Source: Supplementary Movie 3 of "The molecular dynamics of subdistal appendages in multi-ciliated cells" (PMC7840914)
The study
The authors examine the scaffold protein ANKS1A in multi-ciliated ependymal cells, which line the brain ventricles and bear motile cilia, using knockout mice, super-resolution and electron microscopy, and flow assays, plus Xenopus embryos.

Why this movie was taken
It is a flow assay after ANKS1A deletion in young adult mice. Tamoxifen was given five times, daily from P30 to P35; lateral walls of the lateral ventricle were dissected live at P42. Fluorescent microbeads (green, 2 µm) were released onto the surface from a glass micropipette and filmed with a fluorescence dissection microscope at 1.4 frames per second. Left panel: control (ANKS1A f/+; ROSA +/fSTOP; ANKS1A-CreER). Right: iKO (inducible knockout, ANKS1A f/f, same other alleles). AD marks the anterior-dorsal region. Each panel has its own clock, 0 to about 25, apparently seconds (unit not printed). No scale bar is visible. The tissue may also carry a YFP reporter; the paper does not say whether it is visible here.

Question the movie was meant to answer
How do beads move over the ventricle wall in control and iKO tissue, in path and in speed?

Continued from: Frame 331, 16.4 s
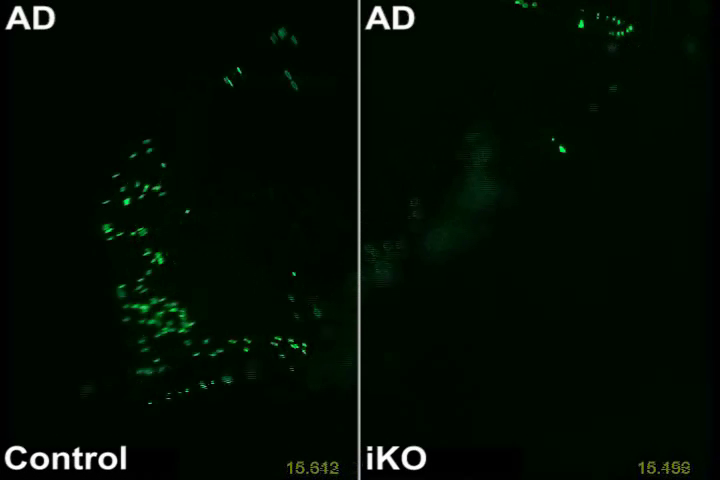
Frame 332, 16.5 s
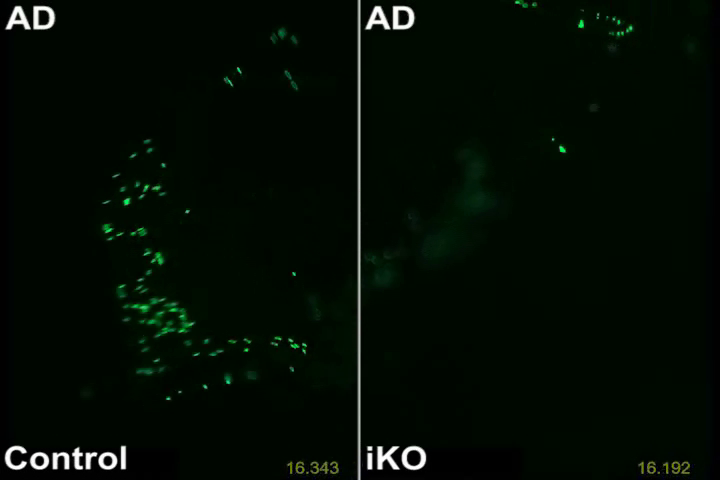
The control ependyma carries two stragglers dorsal to the row posteriorly side by side. The clean exposure leaves them as a faint blurred pair with nearly the same spacing and tilt, so neighbouring patches of cilia probably push in much the same direction there. Their blurring shows they also leave focus, while the sharp bead just dorsal to them stays put, which supports its being stuck. The file ventral to the bend still advances posteriorly in similar steps, so flow long outlasts the main pulse.

The iKO ependyma still drives directed but uneven transport. The lone posterior bead advances anteriorly and ventrally by somewhat more than the control pair's step, whereas margin beads creep ventrally about a third as far as that bead. A blurred bead just behind the margin also turns mostly ventrally with a short step, so the slow zone reaches a little way inward and is not confined to the last beads. Weak local ciliary drive or a normal turning zone both still fit. This resolves the step seen blended before; it is not an additional one.

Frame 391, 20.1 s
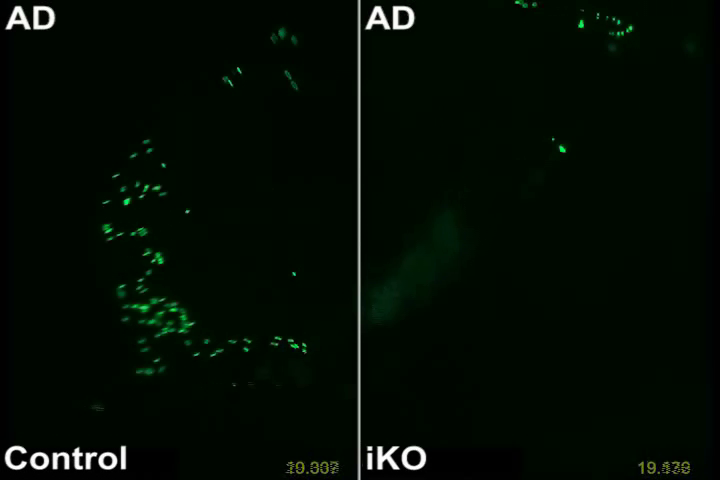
The control ependyma has almost finished exporting the pulse. The file ventral to the bend runs posteriorly at a fairly steady pace, fades from focus and leaves little behind, while the paired stragglers exit posteriorly. The very dim anterior bead I placed outside the lane now curves from ventral to posterior, though slowly, so it is probably rounding the outer edge of the same turning current. The sharp beads in the bend, and most of those in the row, stay stuck.

The iKO ependyma still transports beads, but unevenly. The lone posterior bead, increasingly faint, keeps moving anteriorly and ventrally at least as fast as the control's trailing file. The blurred dorsal group moves more slowly, yet about twice as far as the margin beads, which still creep ventrally without speeding up. The trailing group therefore closes on them, merging into one compact, defocused band. This deceleration supports a persistent slow zone, but weak ciliary drive, normal turning, the chamber edge or bead height could each produce it.

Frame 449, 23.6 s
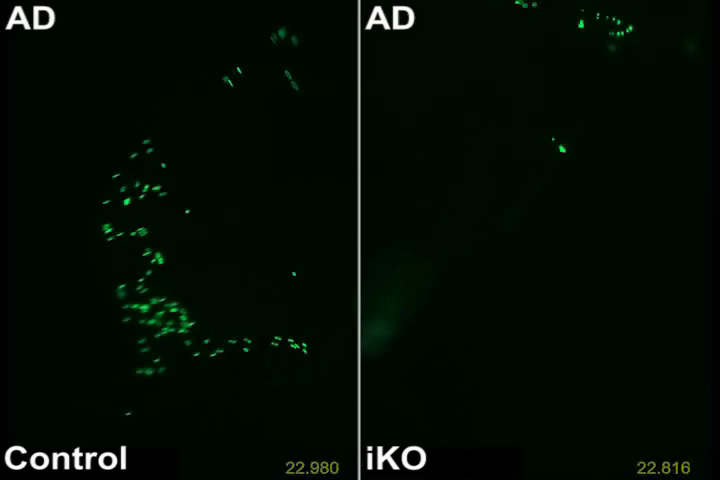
The control ependyma still moves its last visible bead, beyond the main current's ventral side. The dim anterior bead from my last note has completed its turn and now travels posteriorly with barely any ventral drift. Its steps lengthen slightly and it sharpens into focus, so it is probably sinking closer to the cilia or entering a stronger lane, as earlier beads did there. The rest of the file and haze have gone, leaving essentially only the stuck beads.

The iKO ependyma keeps pushing its merged band ventrally along the anterior margin. The trailing end advances faster than the leading end, so the band shortens, although dimming and loss at the field edge may add to this. The leading end still does not accelerate, yet over the interval it moves nearly as far as the control's outlying bead. Slow transport at the edge is therefore not unique to the iKO, which weakens any claim that ANKS1A loss alone causes it. The lone posterior bead becomes too faint to track reliably.

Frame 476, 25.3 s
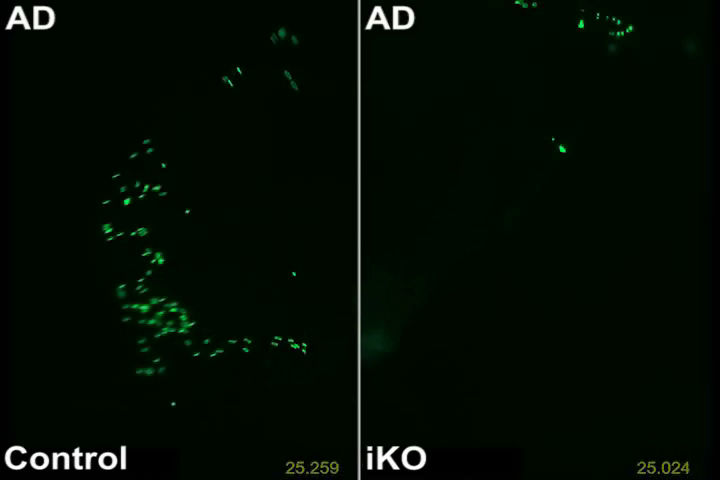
The control ependyma speeds up its last visible bead yet again, and that bead now drifts slightly dorsally as it heads posteriorly. Each step is longer than the one before, and the last is about half as long again as the first. The jet is long spent, so the bead is probably being drawn into the faster ciliary lane along the ventral row, as earlier beads were.

The iKO ependyma still creeps its defocused band ventrally along the anterior margin, by roughly a quarter of the control bead's distance. The two were nearly matched in my last note, so the control's outlying slowness was transient, whereas the iKO margin has never visibly recovered. That strengthens the case for weak local drive, perhaps from basal bodies less well anchored or aligned without ANKS1A. However, the band is dim and partly at the field edge, so a normal slow zone, the chamber edge or bead height remain possible. The iKO keeps a directed path here; one tissue per genotype cannot settle the speed defect.

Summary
Ependymal cells line the ventricle with tufts of motile cilia. When basal bodies align within and between cells, the strokes should add up to a directed current, which the beads report. Before release, the visible beads are stuck, so they show no flow. The control's pulse is released at about 5.9–6.7 s and sweeps anteriorly and ventrally. It then turns posteriorly along a ventral lane, whose posterior end the first beads reach by 9.7 s and a continuous stream by about 10.4 s. By 13.4 s most of the pulse has become a haze there, and by 15.6 s even that is faint. Stragglers keep moving to about 25 s, and several speed up on entering the lane. Transport around a bend long after release points to cilia rather than the jet.

The iKO's beads, released at about 4.4–5.2 s, leave against a jet that points posteriorly and form a sparser anterior-ventral file. Its first beads reach the anterior margin by 8.1–8.8 s, slowing sharply as they do so. Later beads do the same, turn ventrally by about 11 s, and creep as a defocused band until 25.0 s.

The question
The movie answers partly. Path is the clearer part: control beads follow a curved anterior-ventral-posterior stream (11.2 and 13.4 s), while iKO beads keep a directed anterior-ventral path (11.0 s), then drift ventrally along the margin (15.5 and 25.0 s). The control route is the known one, anteriorly in the dorsal corridor, ventrally at the anterior horn, then toward the foramen of Monro (PMC11870595), and the study's separate wild-type tissue shows it too. No posterior turn is seen in the iKO; the study's full knockout likewise runs to the anterior edge without one. A turn could still lie outside either field.

On speed, the iKO's leading beads advance about three-quarters as fast as the control's front from release to margin, if magnifications match. Later sharp iKO beads cross mid-field in steps about half as long as the leader's, and margin beads never visibly recover. These findings suggest weaker drive after ANKS1A loss, in line with the authors' description of slowed, congested flow. However, the jet helped the control and opposed the iKO, some iKO beads matched control steps, and release site, bead number and height differ. One tissue per genotype cannot establish the defect.

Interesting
First, the control wall ends with about twice as many stuck beads as it began with, in the dorsal stretch, the bend and the ventral row alike, while the iKO's dorsal arc barely gains any. Ciliary tufts or mucus-like surface material may trap passing beads; the denser control pulse alone could also account for it. The retention is clear, the cause a guess. Matched bead doses, coated beads and labelled cilia would test it.

Second, stuck control beads stay elongated, with orientations that vary by region. Tufts may swing them along the local beat axis. Confidence is low, because some lie across the stream and doublets or defocus could mimic this. High-speed imaging of beads and cilia, followed by basal-foot staining, would test it.

Third, control beads speed up as they enter the ventral lane, whereas iKO beads slow toward the anterior margin. Wild-type beads in the study's other assay also slow at the anterior bend, then run on, so the sign to look for is failure to recover rather than slowing itself. Patchy ANKS1A loss could deepen a normal slow zone. I am fairly sure of the speed patterns, unsure of the cause. Matched release sites, height-resolved tracking and ANKS1A staining of the same tissue would separate regional variation from deletion.

